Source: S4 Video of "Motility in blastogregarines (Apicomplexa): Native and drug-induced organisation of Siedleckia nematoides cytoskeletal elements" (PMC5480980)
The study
The authors examine how the blastogregarine Siedleckia nematoides, a single-celled apicomplexan parasite of the intestine of the marine polychaete Scoloplos cf. armiger, moves. They treat living parasites with drugs acting on actin or microtubules, and use light, electron and confocal microscopy.

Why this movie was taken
It belongs to the tests of whether microtubules take part in movement. Small pieces of host intestine with parasites were placed on a cavity slide in filtered seawater containing 10 μM oryzalin, a microtubule-disrupting agent (stock made in DMSO), and filmed after 30 min of incubation. Both attached and detached parasites were filmed. It is a single-panel, greyscale light-microscope view of unlabelled, wild-collected material; no fluorescent marker is used. There is no printed clock or scale bar, and the frame interval and real duration are not stated; many frames of the file are duplicates.

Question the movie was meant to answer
How do attached and detached parasites move after 30 min in this drug, and does movement differ between regions of the cell body?

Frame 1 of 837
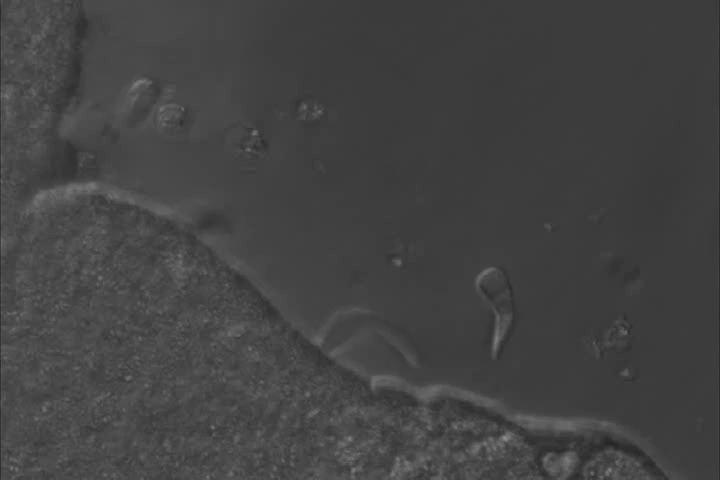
*Siedleckia nematoides* is a slender, flattened parasite that normally anchors its apical end to the host's intestinal lining, leaving the rest of the cell free in the gut lumen. Work on untreated cells describes pendular, twisting and undulating movements rather than the gliding of many apicomplexan zoites. Beneath its pellicle, a plasma membrane over an inner membrane complex, lie layers of longitudinal microtubules and polymerised actin. The microtubules are thought to help drive or shape bending, perhaps through cross-links. Oryzalin binds tubulin and blocks microtubule assembly, so this test asks how much movement survives after 30 min, and where along the body.

Here the granular gut tissue keeps a well-defined margin, while rounded bodies nearby are probably shed host cells. One parasite lies in the seawater with no visible contact with tissue; it is probably detached. Its body is bent, broad and rounded at one end and tapering at the other, though a folded or twisted ribbon could also look club-shaped. Nearer the tissue, faint arching bodies probably belong to attached parasites partly out of focus. The cells can therefore still hold curved shapes, but one frame cannot show whether these are active bends or fixed postures, nor whether the microtubules have been lost.

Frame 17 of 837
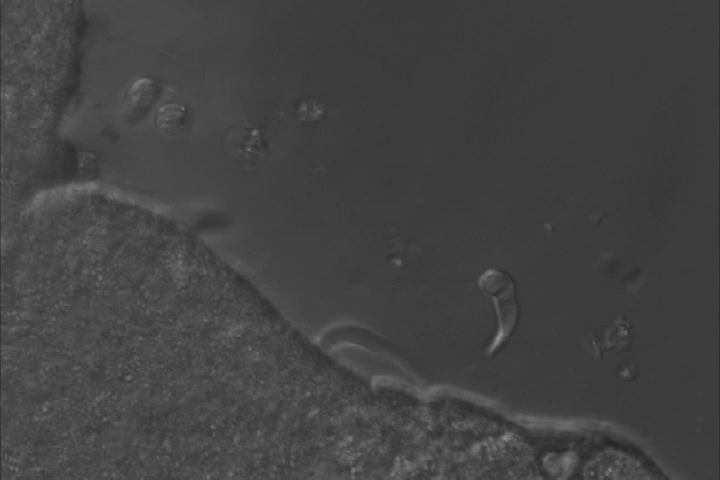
Both parasites are still bending actively after 30 min in oryzalin, which settles the earlier doubt about fixed postures. The attached parasite pivots about its anchored end: its free part unbends from a high arch, swings down, then curves over until it lies close to the host epithelium. The largest change comes early, and the base holds its place throughout, so attachment survives. The paired arching lines move together, so they are probably the two edges of one flattened body rather than two parasites.

The detached cell tightens into a smoother C, its rounded end curling inward and its tapered end swinging sideways, with little net travel. Nearby shed cells barely move, so currents are an unlikely cause.

Bending probably needs one flank to shorten or slide relative to the other. Either enough microtubules have survived the drug for this, or actin-based forces contribute; the movie cannot separate these.

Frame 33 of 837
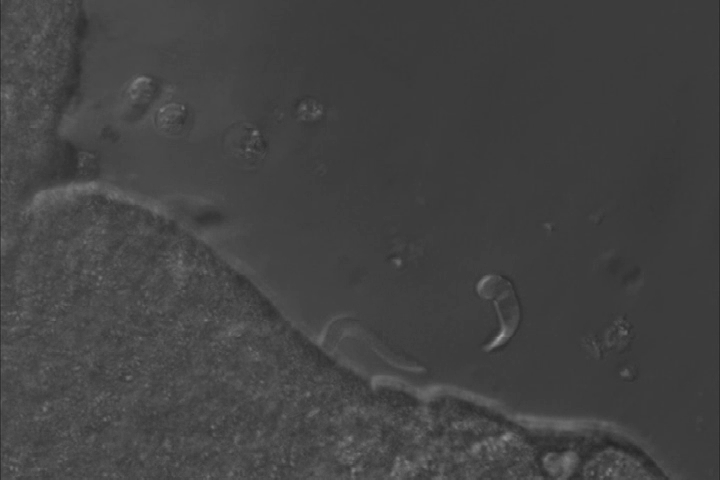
The attached parasite now bends in two directions at once: the part near its anchor stays arched and grows steeper, while the tail end takes on the opposite curve and lifts slightly off the host epithelium, giving a shallow S. It changes little at first; then the reverse bend appears and is kept as the arch rises. The anchored base again stays put. The two outlines now converge toward a single free tip, which supports reading them as the edges of one flattened body.

Opposite curves mean bending is set separately along the cell, so a hinge at the base alone cannot explain it. Probably opposite flanks shorten or slide in the two regions, as in the undulation described for untreated cells. Elastic recoil, a twist, or the tail pressing on the bulging tissue could also contribute.

The detached cell only tightens its C slightly, its rounded end curling inward, without swimming or gliding away. Regional bending therefore persists in oryzalin, whatever remains of the microtubules.

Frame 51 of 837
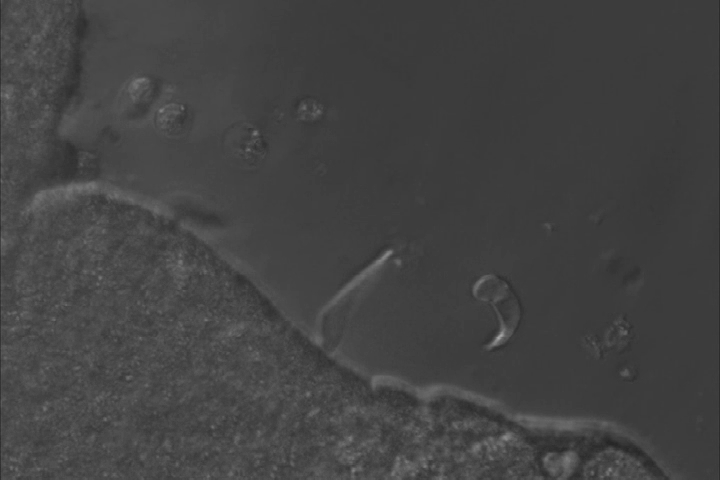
The attached parasite makes a return stroke. Its free part swings off the host epithelium around the fixed anchor and straightens, so that the tail now points into the surrounding water. The swing takes only a few distinct images: the basal arch lifts first with the tail trailing out of focus, then the whole body extends. The S-curve is gone, but a marked bend remains just above the anchor, so the distal body can straighten while the basal region stays flexed.

The base still shows two separated edges, whereas the tail narrows to one sharp line. The flat cell is probably twisted so that its distal part is seen edge-on, though refocusing as the tail rises could add to this.

Together with the earlier downswing, this resembles the pendular movement described in untreated cells. Straightening could be active shortening of the opposite flank, or elastic recoil of the pellicle and any remaining longitudinal microtubules. The detached cell keeps its C, with only a slight shift of its rounded end, so the large stroke at this moment belongs to the attached parasite.

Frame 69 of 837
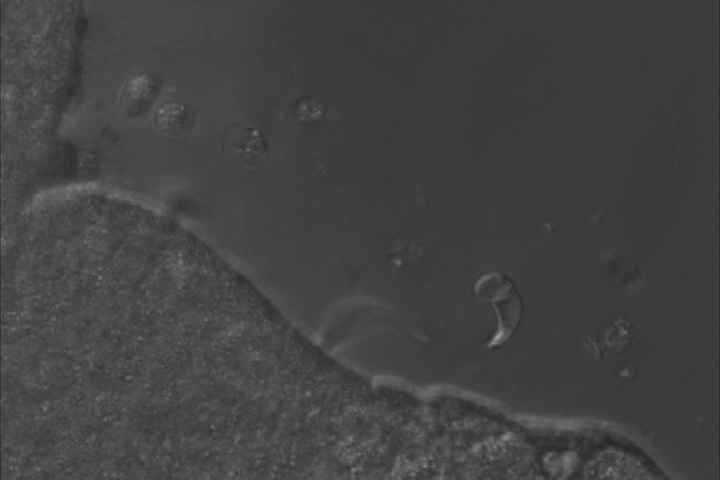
The attached parasite begins a second downstroke, so its bending is repeated and not a single collapse or recoil. The distal body curves first, its tip bowing over while the bend above the anchor stays steep. The arch then deepens, and finally the whole free part drops toward the host epithelium, with the basal region leaning over too. The bend therefore seems to begin distally and involve the base later, at the resolution allowed by a file in which each image is held for about six frames.

The single sharp line spreads into two faint edges as the cell falls, probably because the flat body untwists to show its broad face, although it also leaves focus. A small particle near the raised tip stays behind, so it is not part of the parasite.

Repeated reversal needs fresh energy: elastic recoil could power one phase, but not the whole cycle. Whether remaining microtubules or actin-based forces supply it is unresolved. The detached cell keeps its C with only slight shape change.

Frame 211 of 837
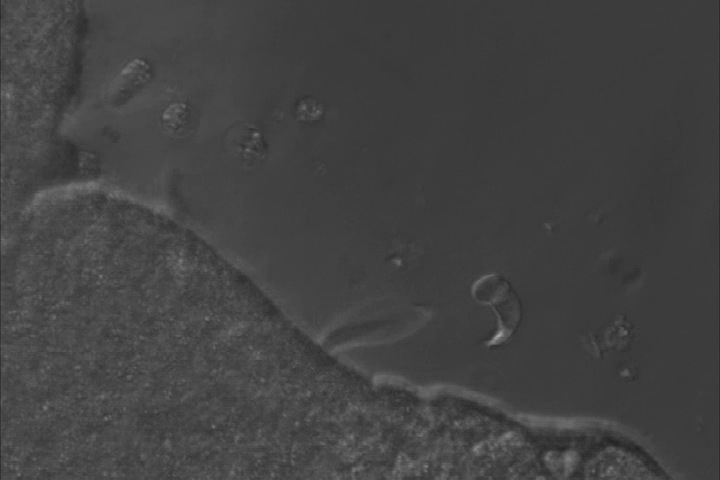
The attached parasite is beating rhythmically: it repeats almost the same sequence of shapes, roughly every 68 frames, with no clear loss of swing or grip in oryzalin. The upstroke starts near the anchor, where the arch steepens while the tail still lies low; the body then rises quickly and extends. The downstroke again begins with the tip bowing. Such a repeatable order suggests regionally timed bending, though what sets the timing is unknown.

The detached parasite makes its first large movement. Its rounded end uncurls, then the cell folds or twists across its middle so that the rounded part swings out of focus (frames 105-129). It straightens into a club, its tapered end curves and its rounded end curls back into the C. It gains little ground, probably because without an anchor its bending mainly rocks the body.

Near the tissue notch, one presumed shed cell changes outline and shifts, and a blurred projection on the epithelium tilts about its base; either could be another parasite. Sustained cycling fits drug-resistant or surviving microtubules, or an actin contribution, but cannot distinguish them.

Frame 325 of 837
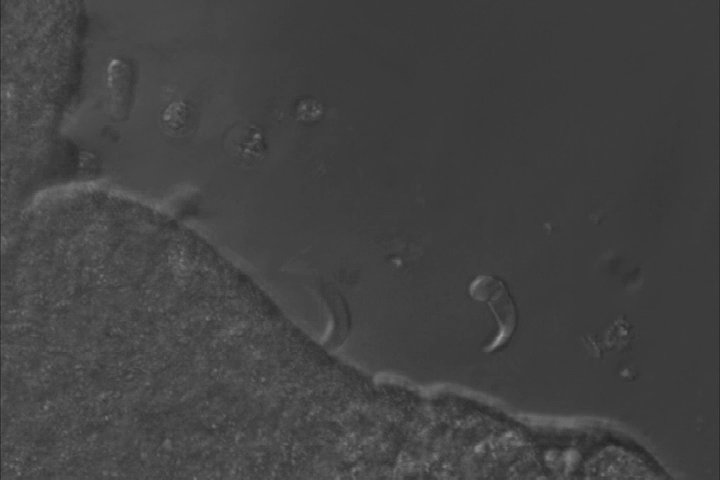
The attached parasite now varies its beat and ends by bending to the other side of its anchor. After falling and rising again, it makes an unusual downstroke: the base leans over first while the tip still points up into the water, giving a reversed S (frames 273-281), so a fall need not begin at the tip. It then drops, rises once more, swings past upright and curls over the opposite stretch of host epithelium, reversing the curvature even near the base. Its grip holds throughout. Passive recoil alone is unlikely to carry it so far past straight. Perhaps either flank can generate bending; alternatively, a twist of the flat cell turns the same flank to face the other way.

The detached cell uncurls, kinks and again folds or twists across its middle, then extends into a club and returns to its C almost in place. It remains flexible but gains no useful travel.

The blurred projection on the epithelium repeatedly tilts about a fixed base, making a second attached parasite more likely. The body near the notch also reorients, but its identity remains uncertain.

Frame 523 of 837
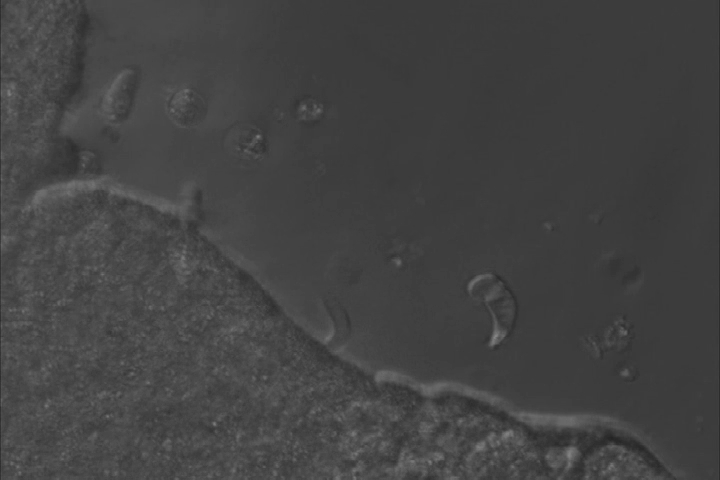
The attached parasite returns from its overswing and completes further strokes with its grip and reach intact, so oryzalin has caused no visible decline over this stretch. The return is led by the base, which leans over while the tip still lags out of focus. Two ordinary strokes follow, the tip bowing before the body drops. After resting low again (frame 501), the cell rises and once more swings past upright to lean the opposite way, so the overswing at frame 325 was not a single accident. The base stays visible while the distal part leaves focus, showing that the stroke is three-dimensional; twisting of the flat cell could therefore contribute to the reversal.

The projection farther along the epithelium leans over and stands up again about its fixed base, strengthening its reading as a second attached parasite.

The detached cell holds its C, then kinks, folds across its middle (frames 401-423), opens into a club and curls back to a C that it keeps to the end of this stretch, with almost no travel. Sustained bending shows that force generation persists, but not which filaments supply it.

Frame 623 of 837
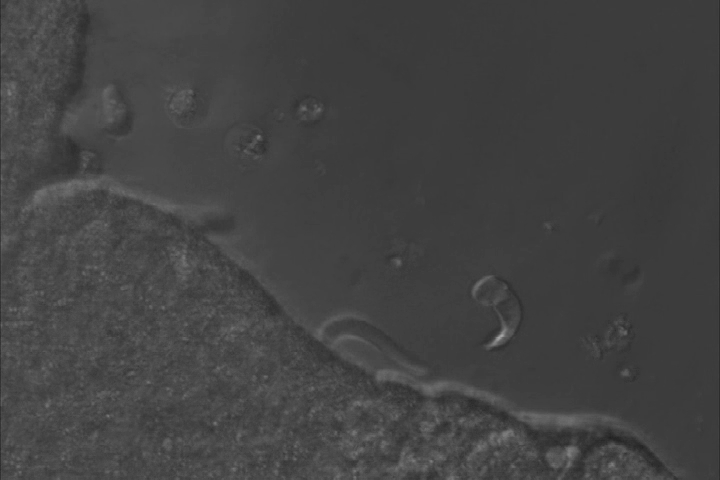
The attached parasite first deepens its overswing, curling until its tip nearly reaches the opposite epithelium (frames 529-533). It comes back base first: the region above the anchor leans over while the distal part still trails on the far side. It then drops into its usual arch, rises, extends, bows from the tip and settles along the epithelium. Its anchor holds throughout, and the next rise stays on one side, so the overswing is intermittent.

The cell also twists while extended. Its two edges merge distally into one sharp line while the tip hardly moves, then part again as it falls. This makes refocusing during the rise a weaker explanation and suggests that torsion is timed with bending. Helically arranged forces or uneven sliding between the flat faces could produce it, but the filaments responsible are unresolved.

The second probable parasite rises and leans with similar timing in the last cycle, slightly ahead on the downstroke. This could be coincidence or weak coupling; the nearby shed cells barely shift, arguing against bulk flow.

The detached cell folds or twists across its middle, opens into a club, then curls back to its C, again almost in place.

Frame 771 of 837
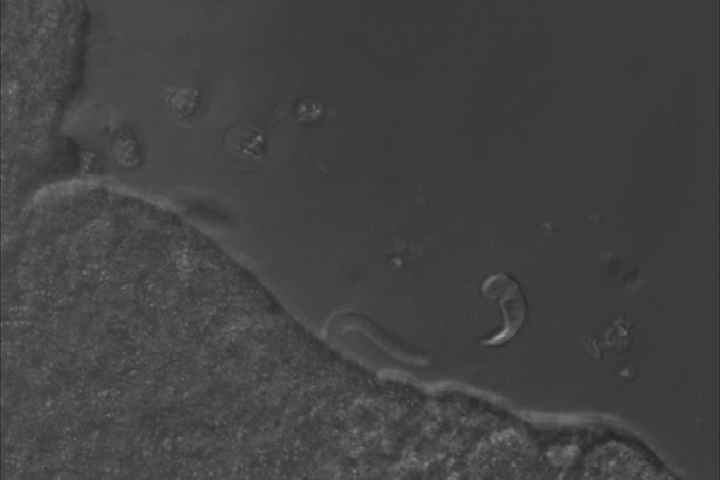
The attached parasite again beats to both sides of its anchor. It rises past upright, curls over until its tip nearly meets the opposite epithelium (frame 669), and returns base first. Its next stroke is ordinary: the basal arch steepens, the body rises quickly, and the tip bows before the fall. As it drops, the edges spread distally while the region above the anchor narrows, so twist probably shifts toward the base, though defocus hides part of it. It then lifts its tail off the epithelium in an S, renewing the opposed regional bending seen at frame 33. Reach and grip are undiminished.

The detached cell kinks, folds across its middle and unfolds into a club, then curls its tapered end before its rounded end. Regions therefore bend in sequence without an anchor, yet it barely travels.

The second probable parasite rises fully only once while the first makes two strokes, and leans down while the first rises, so the similar timing at frame 623 was probably coincidence rather than coupling. The body near the notch shifts and looks oval and granular, more like a shed cell. Force generation persists, but its filaments remain unidentified.

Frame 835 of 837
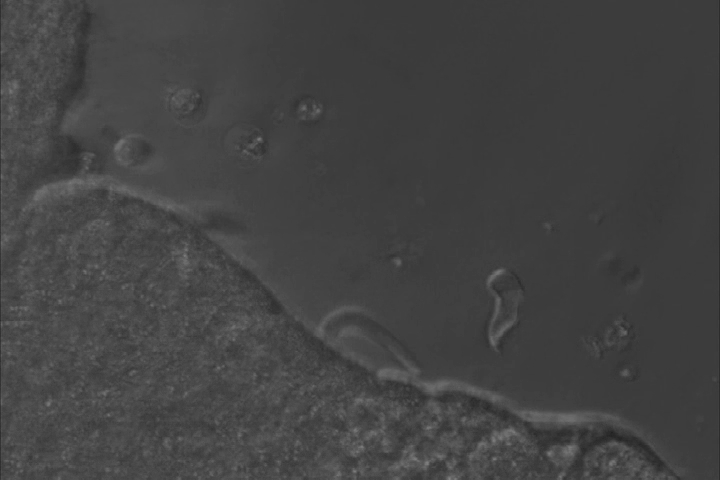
The attached parasite ends the movie still beating to both sides of its anchor, so 10 μM oryzalin has stopped neither bending nor attachment in this stretch. From its low S it steepens the basal arch, rises, swings past upright and curls over the opposite epithelium. It then returns base first, its tip lagging, and arches back down, its edges parting again near the tissue. The reversal reaches almost to the base, so the basal region bends as well as the tail.

The detached parasite holds its C through most of this cycle, then opens and kinks behind its rounded end, narrowing there as if twisting, with little travel. Bending is therefore regional in both cells, but only the anchored one makes a sweeping stroke.

The second probable parasite also rises and leans once, without an obvious overswing, probably beating independently. The body near the notch turns from oval to round, probably tumbling.

Force production survives, but drug-resistant microtubules and actin-based forces both remain possible; without the same cells filmed before treatment, subtler slowing cannot be excluded.

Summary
*Siedleckia* holds the host epithelium with its apical end and bends its free, flattened body. Opposed layers beneath the pellicle probably shorten or slide differently along the cell. In oryzalin, the attached parasite arched and dropped (frames 1-17), formed an S (frame 33), rose (frame 51) and bowed again from the tip (frame 69). It repeated this about every 68 frames to the end, some 12 strokes, without visible slowing, and its grip never failed. Four strokes went past upright and curled over the opposite epithelium (near frames 325, 530, 669 and 803).

The detached parasite worked differently: it held a C, uncurled and kinked, folded or twisted across its middle, opened into a club and curled back almost in place. The folds come near frames 120, 273, 415, 557 and 710, with another starting at 835. It therefore cycles about every 145 frames; the repeated return of nearly the same C argues against random floppiness. A second probable attached parasite repeated its pattern about every 124 frames. Real durations are unknown.

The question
Partly answered. After 30 min in 10 μM oryzalin, attached parasites sweep around a fixed base, while the detached one bends and twists with little travel. Movement differs along the attached body: the base stays put, the region above it steepens before the rise, and opposite curves coexist (frames 33, 771). Falls take two forms: the tip bows first in ordinary strokes (frames 69, 597), but the base leads at frames 273-281 and on returns from overswings. In the detached cell bending is also regional. A related *Siedleckia* has a club-like apical end (PMC11500723), so the rounded end might be apical, but the movie cannot show this.

The paper's untreated films help only in part. There, attached parasites also bend and twist repeatedly from a fixed base, with tighter coils, one of them about every 4 s by that film's clock; a detached one also coils and folds without leaving its area. Poor travel is therefore not evidence of a drug effect. The weaker coiling here could be a drug effect or a difference between individuals. Without a time scale or microtubule staining, this movie cannot show whether oryzalin slowed movement or removed any microtubules. In *Toxoplasma*, subpellicular microtubules are unusually resistant to detergent extraction, yet oryzalin treatment shortens them (PMC8744746), so partial loss is possible.

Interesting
1. The detached cell folds at nearly constant intervals, separated by long holds in the C, whereas an untreated detached cell in the paper's film shows no clear repeat. This could reflect an internal pacemaker, perhaps calcium-based, or a mechanical cycle of storing and releasing strain. I am fairly sure of the regularity, but not of the cause or of any link to the drug. Timed recordings of more cells with a calcium dye would test it.

2. The attached cell seems to twist as it bends, its two edges merging when extended and parting as it falls (frames 51, 69, 585-597). Helical force or uneven sliding could explain this. My confidence is moderate because defocus contributes. Fast three-dimensional imaging of membrane-labelled cells, with actin or microtubules perturbed separately, would help.

3. The attached stroke changes form more than pace: overswing occurs in one of about the first six strokes and three of the last six. This might be chance, or a slow change in how bending is shared between flanks. The detached cycle is about twice as long, perhaps because anchorage alters load or contact signals. Confidence is low with so few cells. Filming the same parasites before and after gentle detachment would separate anchorage from individual differences.

